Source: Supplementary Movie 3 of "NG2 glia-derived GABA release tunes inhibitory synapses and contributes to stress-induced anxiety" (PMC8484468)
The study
The authors ask whether NG2 glia (oligodendrocyte precursor cells), which receive synaptic input from neurons, also signal to neurons in the mouse hippocampus, and whether this bears on behaviour after social stress.

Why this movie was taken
To compare calcium activity in NG2 glia of unstressed mice and mice after chronic social defeat stress (CSDS: 10 daily 10-min defeats by aggressive CD1 males, otherwise housed beside them behind a perforated partition). Hippocampal slices from adult NG2-creERTM;GCaMP6s mice were imaged by two-photon microscopy. GCaMP6s (shown in grey, brighter when calcium rises) is expressed in NG2 glia after tamoxifen. Left panels: control; right panels: CSDS. The top panels are the cells shown in the paper's figure; the bottom panels are additional NG2 glia. The printed clock runs from 2.07 to 621 s, about 2 s per distinct image. The scale bar is unlabelled; it is 20 µm in the matching figure.

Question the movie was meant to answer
Does calcium activity in NG2 glia, in somata or processes, differ between control and CSDS mice, and if so how?

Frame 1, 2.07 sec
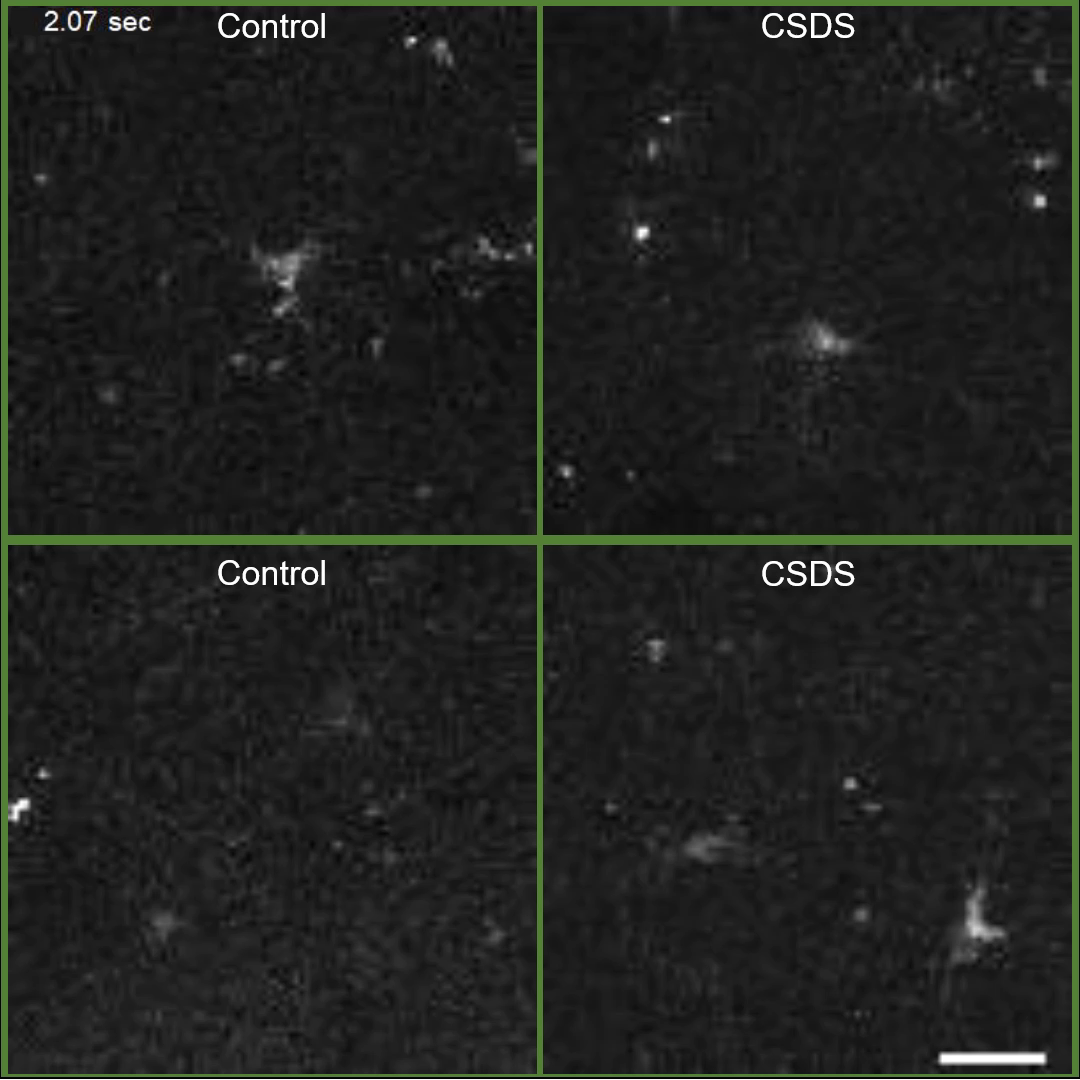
NG2 glia are the progenitors of oligodendrocytes, each with a small soma and fine branching processes that tile the hippocampal neuropil. Other work shows that neurons form glutamatergic and GABAergic synapses on them. Calcium can enter through calcium-permeable AMPA receptors or voltage-gated channels opened by depolarization, or be released from internal stores downstream of metabotropic receptors. Thin processes have little volume, so a modest influx can raise calcium there locally without reaching the soma. GCaMP6s reports these rises; at about 2 s per image, it will capture slow transients but not single synaptic events. The experiment asks whether ten days of social defeat leave a lasting change in this signalling, still detectable in the slice.

At the start, the cells appear mostly near resting calcium. The upper control cell shows a patchy soma with a short process, the upper CSDS soma is compact and dim, and the lower control somata barely rise above background. One lower CSDS cell is brighter, with stubby proximal processes, but a single frame cannot separate raised calcium from stronger GCaMP6s expression or better focus. Most distal arbors are invisible, as expected for a dim resting indicator. The scattered bright puncta could be active process segments or, probably in some cases, autofluorescent lipofuscin of adult tissue; only fluctuation over time would reveal calcium. No group difference can be read yet.

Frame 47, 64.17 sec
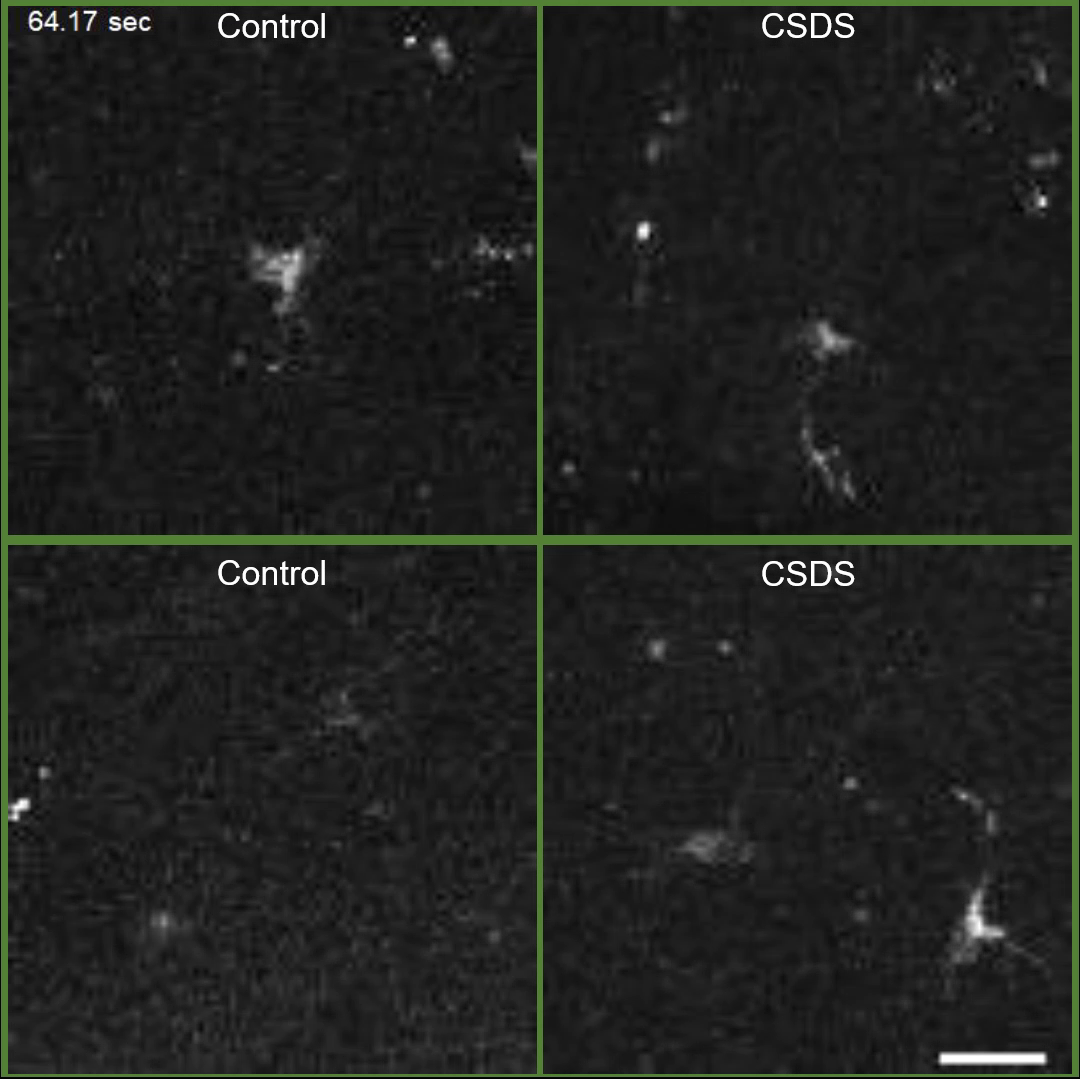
The CSDS cells now produce calcium transients confined to single branches. In the upper CSDS cell, a process segment about 20 µm long, starting roughly 10 µm from the soma, lights up from about 39 s, is dark by 54 s and is lit again at 62–64 s. The soma hardly changes, so focus drift is unlikely and calcium is probably rising locally in the branch, through influx or store release, then being cleared within seconds. Its return in the same segment suggests a repeatedly active domain, but the frames cannot identify the trigger. In the lower right CSDS cell, a descending process lights at 37–41 s, and a distal branch and a fine side process appear by 64 s. Its soma also rises by about a third near 30 s, so not every event is confined to processes.

Control cells answer mainly in their somata. One lower soma brightens from about 47 s, peaks near 50 s and is fading by 58 s. The upper soma climbs by about 40% between 56 and 62 s while static spots nearby stay steady, so this is probably a real calcium rise. No comparable long branch lights up there, but one minute of a few cells cannot establish a stress effect.

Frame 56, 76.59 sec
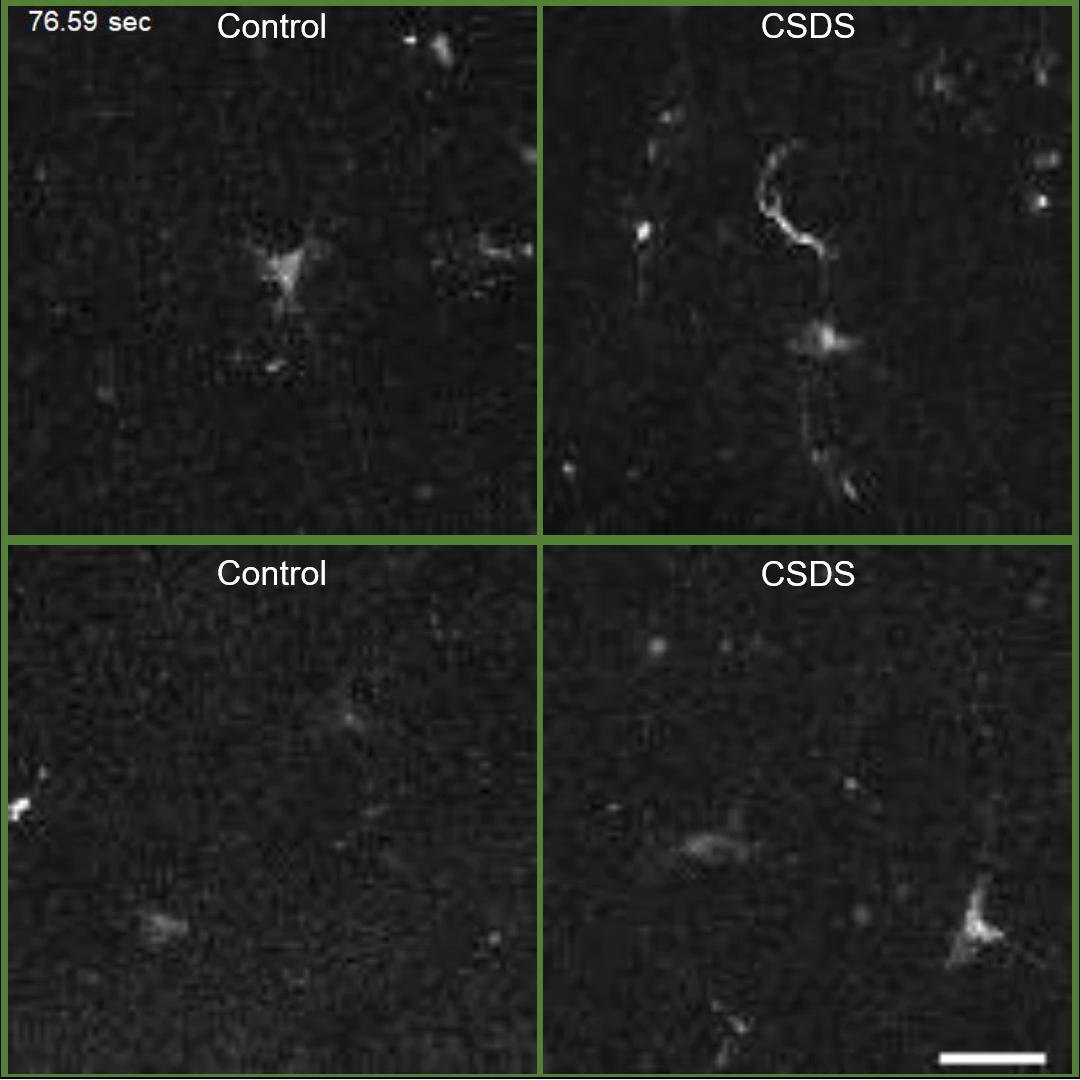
The upper CSDS cell switches calcium activity to a different branch. The process active earlier fades from 64 to about 70 s and then weakly returns, mainly toward its tip. On the opposite side of the soma, a process silent at 74.5 s is lit along nearly 30 µm at 76.6 s. The rise therefore filled this branch within about 2 s, either almost synchronously or as a wave too fast to resolve. Its soma changes little, so branches appear to act as separate calcium compartments. A cell-wide depolarization alone would not readily explain this; local synaptic input, local channel opening or store release are candidates. Neuronal firing may not be needed: in cortical slices, spontaneous transients in these cells persisted in tetrodotoxin [PMC10709653].

In the lower CSDS field, the lit distal branch of the right cell fades by about 68 s. Another process at the field's lower edge is bright at 72–74 s and dimming by 76 s, while a short segment beside the right cell appears only briefly. In the lower control field, the second cell's soma now brightens clearly, from about 62 s to a peak near 70 s, and is subsiding by 76 s, as the upper control soma also returns toward rest. Control calcium is thus somatic here, with no comparable branch-wide event.

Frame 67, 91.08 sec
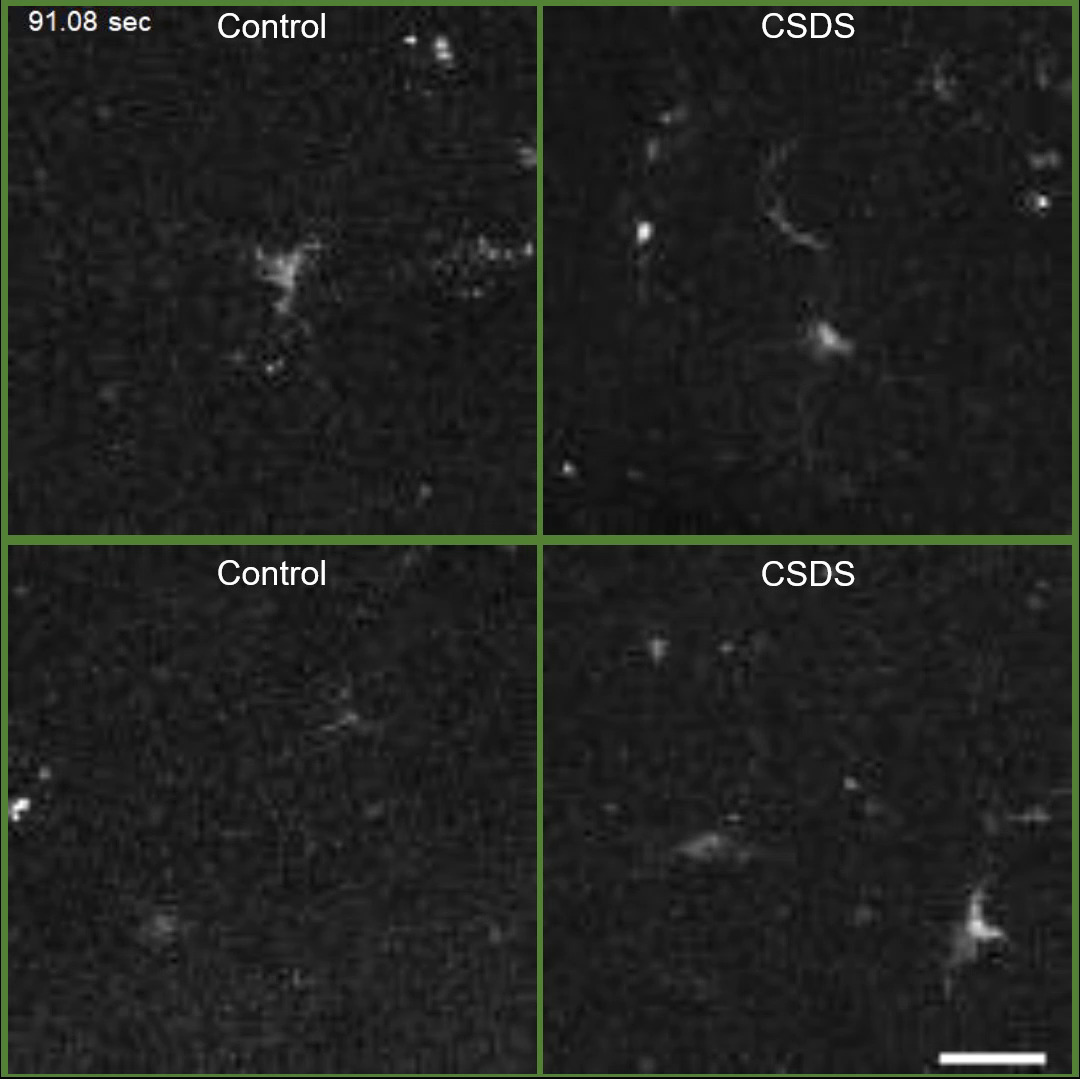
The upper CSDS cell now clears the calcium from its newly active branch. The rise peaks at about 78.7 s, when the far part of the branch catches up with the part nearer the soma. This refines the earlier note: the branch lit within 2 s but was not yet uniformly at its peak, so calcium may have spread outward or simply risen later at the tip. The branch stays bright to about 83 s, then dims, tip first, and is faint by 91 s. GCaMP6s itself decays over seconds, but this decline probably also reflects continued entry or release balanced against pumping and store uptake. The soma shows no matching surge, which supports compartmentalization. The opposite branch also fades.

In the lower right CSDS cell, a process above the soma lights briefly near 85 s, and a side segment remains visible at 91 s. The lower-edge process has gone quiet. Control cells show only small fluctuations.

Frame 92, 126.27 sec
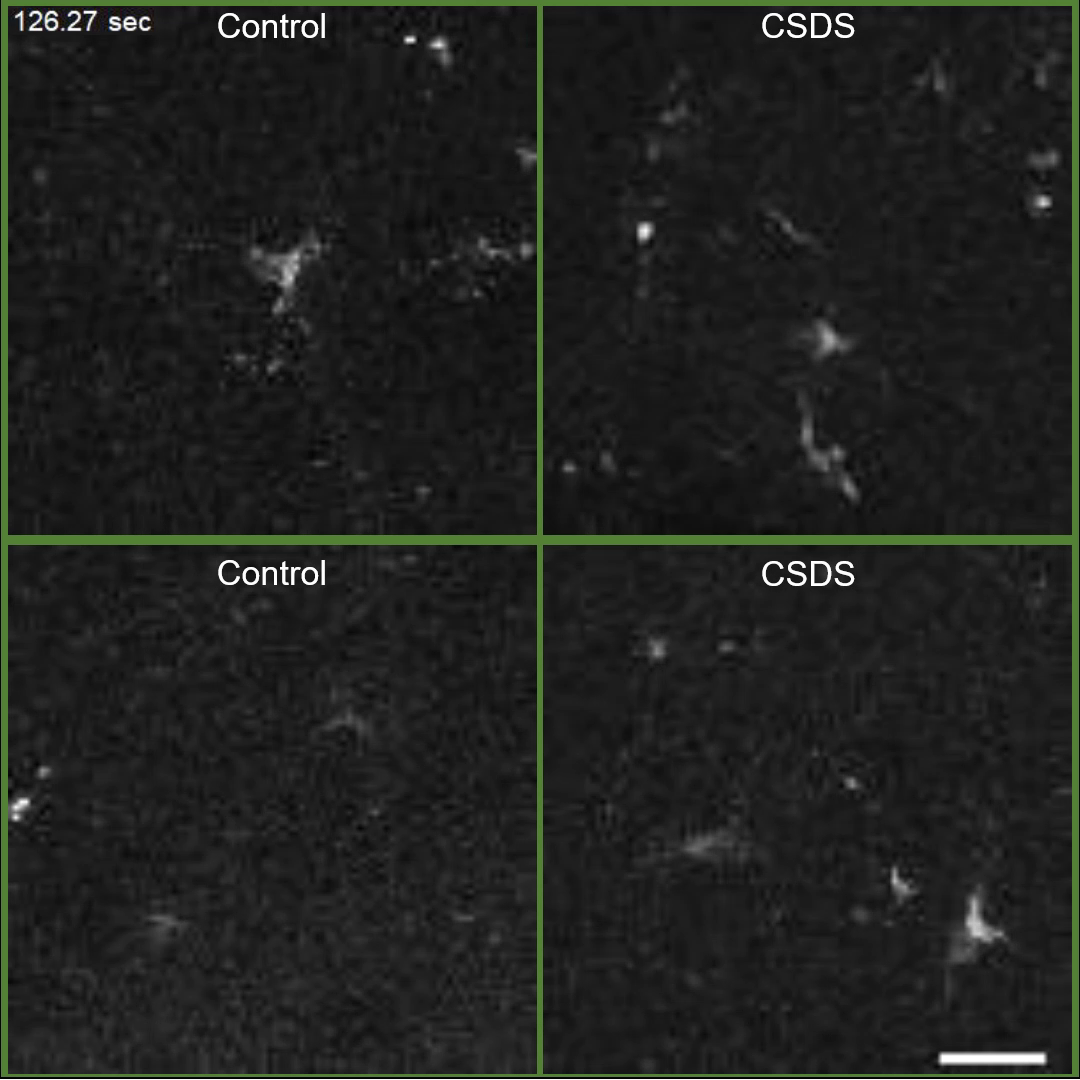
The upper CSDS cell re-excites branches it has already used. The branch fading at 91 s was not finished: calcium rises again by 97 s and fills a fork in it, falls by 101 s and is gone by 108 s. A shorter stretch nearer the soma relights at 126 s. On the opposite side, the other branch builds more slowly, with its far end faintly visible at 114 s, clearer at 120 s and about 20 µm bright by 126 s. That order suggests calcium regenerating from tip toward soma, perhaps by store release, although separate sites rising at different times would look similar. The soma stays nearly steady, so the two branches keep their own timing.

In the lower CSDS field, the side segment near the right cell disappears by about 101 s, and a short new segment, absent at 120 s, lights beside that cell at 126 s. Control somata stay near rest, but control processes are not silent: a small cluster about 9 µm across lights at the margin of the lower control field from about 101 to 108 s, probably fine arbor of a cell outside the field. It is a small local event, with no comparable long branch in these few cells.

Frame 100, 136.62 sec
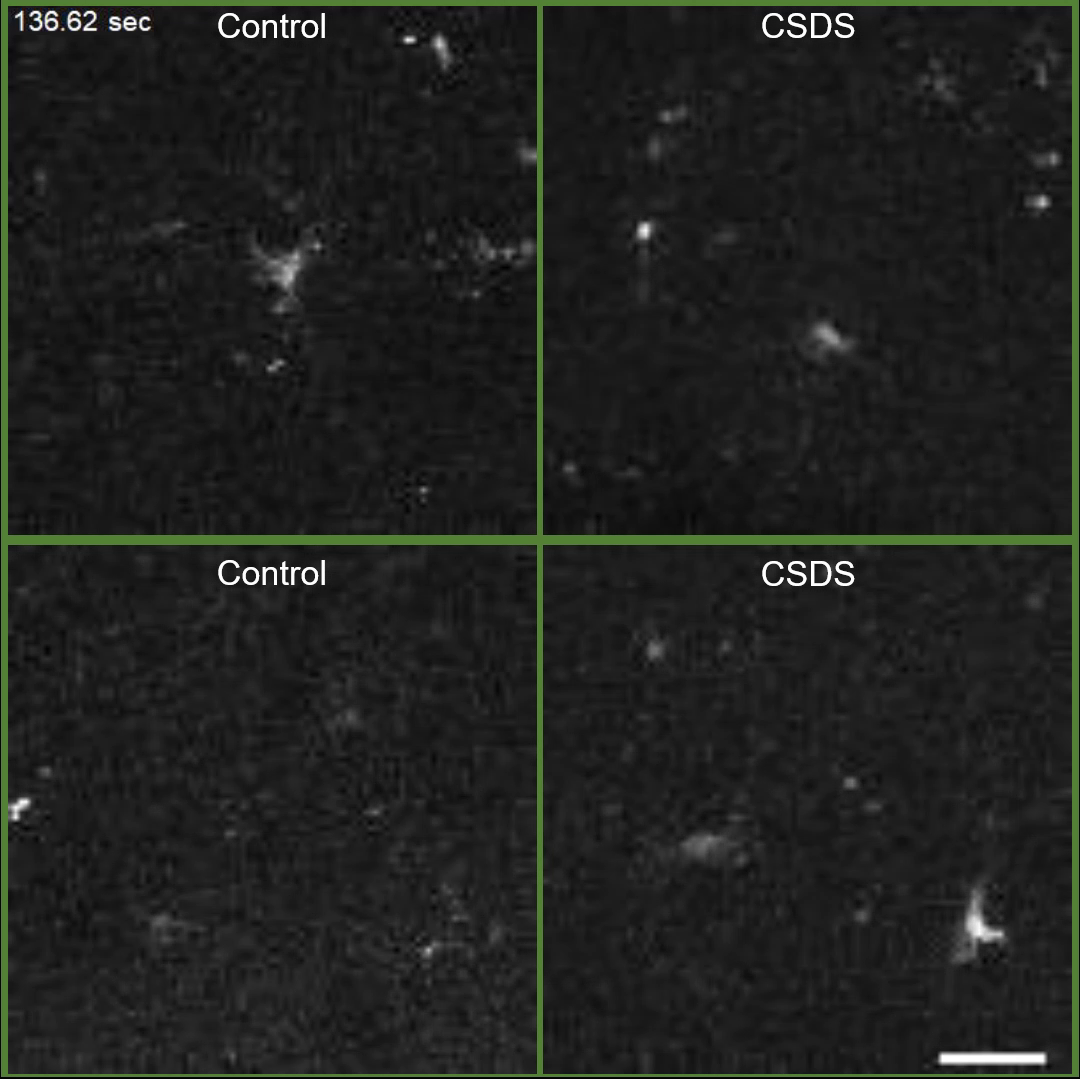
The upper CSDS cell now shuts down both active branches. The short relit stretch is already dark by 130 s, while the longer branch on the other side dims over the same seconds and is gone by about 134 s. In the longer branch the far end stays brightest during the fade. As this end also rose first, it probably holds the main calcium source, with the rest filled secondarily. The soma keeps its signal, so the loss is local clearance by pumps and stores rather than focus drift. In the lower CSDS field, the short segment beside the right cell fades by 130 s and vanishes soon after.

Control glia now show process activity too. In the lower field, a broken, branching patch about 14 µm across builds from faint spots near 130 s to its clearest at 136.6 s. A faint stretch also appears lateral to the upper control soma, too new to call. Branch-scale calcium signalling is therefore not unique to CSDS, and any difference may lie in frequency, size or duration.

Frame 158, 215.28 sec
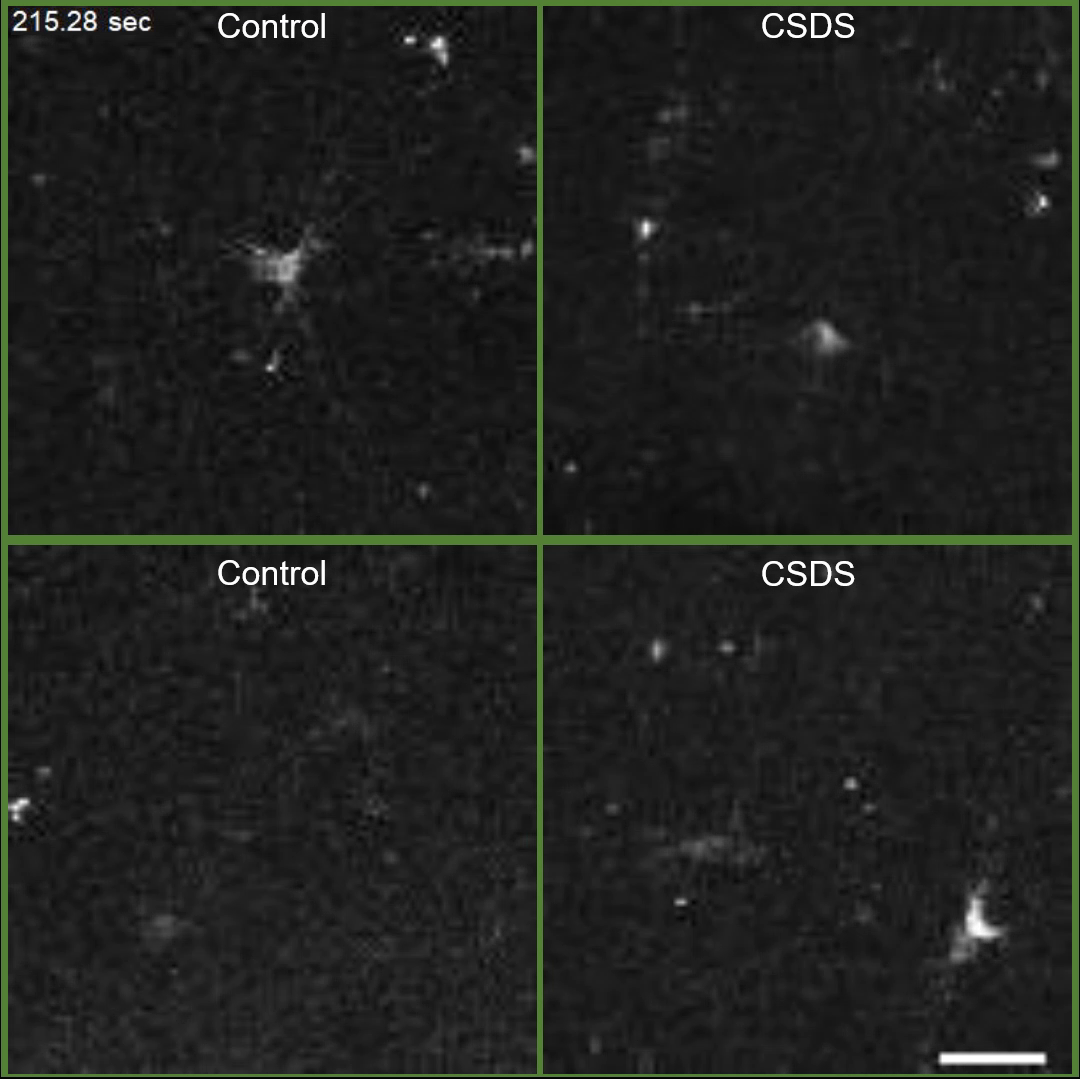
The upper CSDS cell produces another strong calcium transient confined to one branch, but this one builds slowly. The part nearer the soma starts to brighten by about 145 s, after weak activity from 139 s, peaks at 151–153 s and recruits the outer part late, until about 25 µm is lit; by 161 s it is dark. The same branch filled within 2 s at its first firing, so it can be driven either abruptly or by gradual local entry or release spreading outward. The tip of the opposite branch lights weakly at 166–170 s, and the soma itself rises by about a quarter at 180–188 s with both branches dark, so it too can raise calcium alone. By 215 s a different, weaker stretch appears lateral to the soma.

The upper control cell now has a branch-scale event. Its lateral process lights about 15 µm from the soma at 135 s, extends outward to roughly 30 µm by 141 s and fades after 157 s; a fork above the soma is lit at 137–149 s. This is dimmer than the CSDS event, but comparably long and lasting. The lower control patch is gone by 149 s, while a cluster at that field's margin stays lit from about 190 to 217 s. Lower CSDS processes appear near the left soma at 159–170 s and above the right cell at 166–184 s. Here the groups differ more in brightness than in extent.

